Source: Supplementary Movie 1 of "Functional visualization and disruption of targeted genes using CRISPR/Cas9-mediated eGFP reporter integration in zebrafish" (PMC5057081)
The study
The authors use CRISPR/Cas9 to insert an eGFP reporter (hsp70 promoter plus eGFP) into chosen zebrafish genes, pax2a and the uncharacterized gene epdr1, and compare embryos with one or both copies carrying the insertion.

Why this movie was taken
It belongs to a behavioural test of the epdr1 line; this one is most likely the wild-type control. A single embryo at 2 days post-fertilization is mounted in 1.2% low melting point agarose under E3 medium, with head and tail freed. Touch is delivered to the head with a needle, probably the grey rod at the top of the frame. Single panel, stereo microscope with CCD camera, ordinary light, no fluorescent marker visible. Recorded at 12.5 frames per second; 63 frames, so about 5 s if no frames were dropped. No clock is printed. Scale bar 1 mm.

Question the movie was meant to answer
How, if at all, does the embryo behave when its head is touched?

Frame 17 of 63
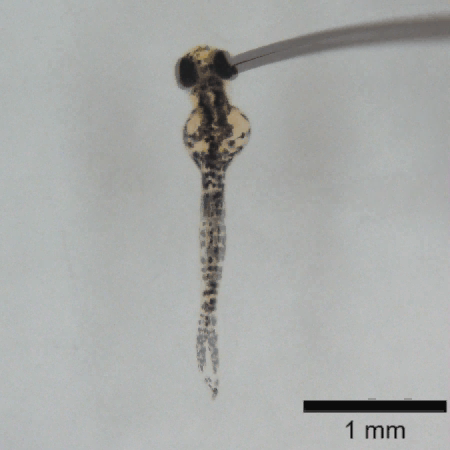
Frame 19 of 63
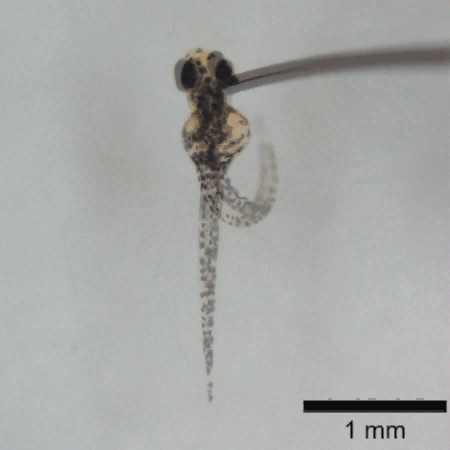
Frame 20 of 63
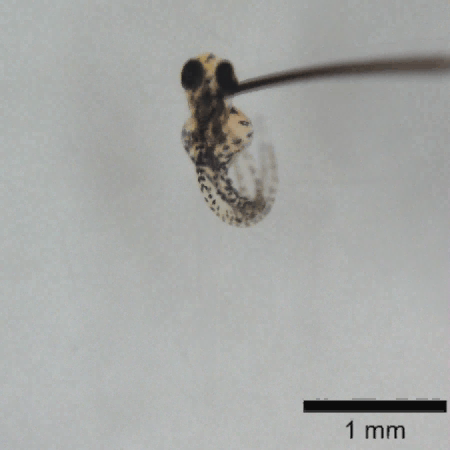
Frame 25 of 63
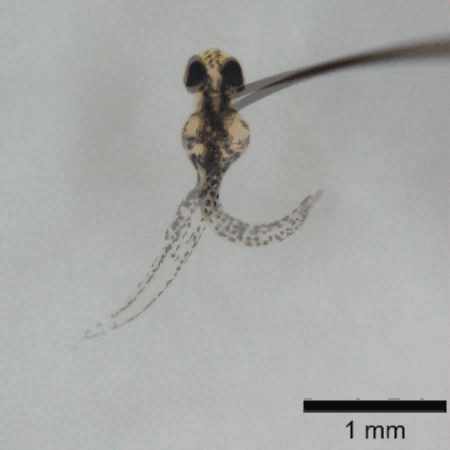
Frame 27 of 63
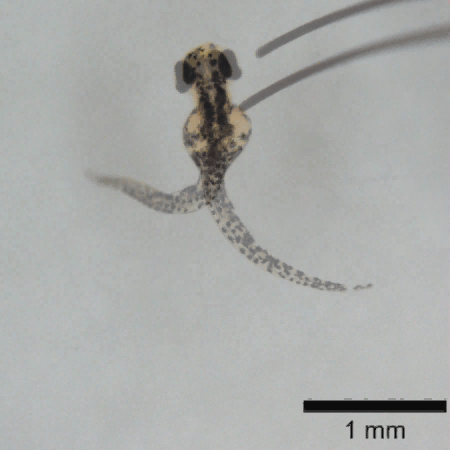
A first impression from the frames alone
Largest bend goes toward the touch and is held for about 0.3 s. The frames show the tail folding right, toward the needle, until its tip points headward. The fold tightens in frame 20, then opens in stages through frame 22. The head turns right against the needle. Established knowledge: crossed Mauthner output to a right-side touch should first contract left muscle, and a fast escape bend lasts only tens of milliseconds. Inference: sustained right-side drive with the left side silenced, closer to struggling, or pushing the head left excited sensory endings elsewhere. A brief leftward start could have fallen between samples.

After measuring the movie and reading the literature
Fish embryo tail seen folded toward pressing needle
In one of two large responses to a needle on the right side of its head, a wild-type two-day-old zebrafish embryo had its tail folded toward the needle in five camera exposures in a row, but the camera was too slow to show whether that was its first movement or one continuous hold.

The test that would decide this finding, high-speed film of the same touch, cannot be run on these files. Neither the first direction of movement nor a continuous hold can be established.

What is seen is a deep rightward fold of the tail in a wild-type 2 dpf embryo while a needle presses on the right side of its head. It occurs in one of nine large responses in three embryos. Each displayed frame is a near-equal blend of two exposures, and unmixing gives clean poses. The tail is straight in exposures 17-19, then lies to the right in five exposures (96, 102, 67, 82, 69 degrees) before alternating sides. The samples span 320 ms at the stated 12.5 fps, but the tip points headward in only three and is swinging back by the fifth. The peak barely exceeds a later left bend of 95 degrees. Support for the head turning right is weak.

Three measurements weigh against the first reader's interpretation. Bends are first sampled away from the needle in six of nine responses, toward it in two and ambiguous in one; this embryo's own first response was leftward. That excess is itself not significant (P = 0.14). Runs of four same-side exposures, away from the needle, occur in both other movies. And five in a row is not exceptional: from the other movies' same-side frequency of 43-56%, a run this long is likely somewhere in such a data set (0.58-0.97). Aliasing near 25 Hz would also give it in about a quarter of cases. In favour of one long bend is the orderly tightening and opening of the poses.

I favour an ordinary restrained touch response sampled too slowly, probably with one long right coil or counterbend (about 60%) and probably with an unseen leftward start (about 65%). The needle stayed in contact and the head was pushed left, but silencing of the left side and activation of other endings are untested.

The nearest known result is the long initial coil of Xenopus tadpoles gripped at the head, whose fictive equivalent is usually opposite the stimulus. Zebrafish needle touch on the trunk was contralateral in eight of eight larvae, although single sensory cells can drive ipsilateral turns. Wild types at 6-8 dpf turn away from nearly 98% of ear-region jets. The source paper says only that touch responses were normal. What remains new is one unreplicated example, of low interest until filmed faster.

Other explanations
1. Aliasing of fast alternating beats (about 40%, as above). FOR: s25-s28 alternate at the sampling limit; sine simulation with 10% jitter gives five same-sided samples in 23-24% of cases at 24-25 Hz, 0.6-2% at 18-20 Hz, 7-14% at 28-40 Hz; run test. AGAINST: graded sequence of poses.
2. True toward-first response (about 25%; of which push-evoked and sustained about 8%). FOR: single Rohon-Beard-cell stimulation turned ipsilaterally in 74/90 fast responses; s19 is straight. AGAINST: needle touch in that study was contralateral in 8/8; fictive Xenopus initial bursts were opposite the stimulus in 16/17; this embryo's own first response was leftward.
3. Head push excites other endings (about 10%, overlaps with 2). Head displaced about 8 px left at s19; no contrast of tap with push.
4. Struggling proper (about 15%, overlaps with continuous bend). FOR: maintained contact. AGAINST: only one long bend, then one-exposure alternation; wave direction along the body cannot be read at 80 ms.
5. Blending or motion blur creating the fold: rejected.

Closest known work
Nearest: PMC12723385 (passages read): Xenopus tadpoles gripped at the head make a long initial coil, then struggle. Same: restrained animal, maintained head contact, long bend. Differs: species; initial fictive bursts mostly opposite the stimulus. It cites zebrafish struggling (Liao and Fetcho 2008), not opened.
PMC4904276 (passages read): 30-34 hpf zebrafish; ipsilateral turns to single-cell stimulation, contralateral to needle touch in 8/8, slow flexion in 14/104. Differs: trunk stimulation, younger.
PMC8503961 (passages read): 6-8 dpf; contralateral in nearly 98% of wild-type and heterozygote ear-region jets; ipsilateral bends scored as a category.
PMC6449028 (passages read): head shocks to either side evoked contralateral escapes.
PMC4978520 (passages read): left-right choice by competition between the two Mauthner sides.
Left as new: only a single unreplicated example of five rightward exposures after right-side head contact at 2 dpf.

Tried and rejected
Angles in checks were contaminated by needle, scale bar and alternating unmixing error, and are discarded for a check. A check stopped after the main movie. Blur as a speed measure was dropped: spots stay crisp in most exposures and the double spot rows look like a rolled tail. The claim that five in a row is unusual was tested and not supported. Later needle contacts in this movie (about s32, s43, s56) gave only small bends (centroid 15 deg or less) and are not among the 9 large responses; the large-response count is my visual grouping. AVI header not available, so dropped frames are not excluded. Searches found nothing nearer.

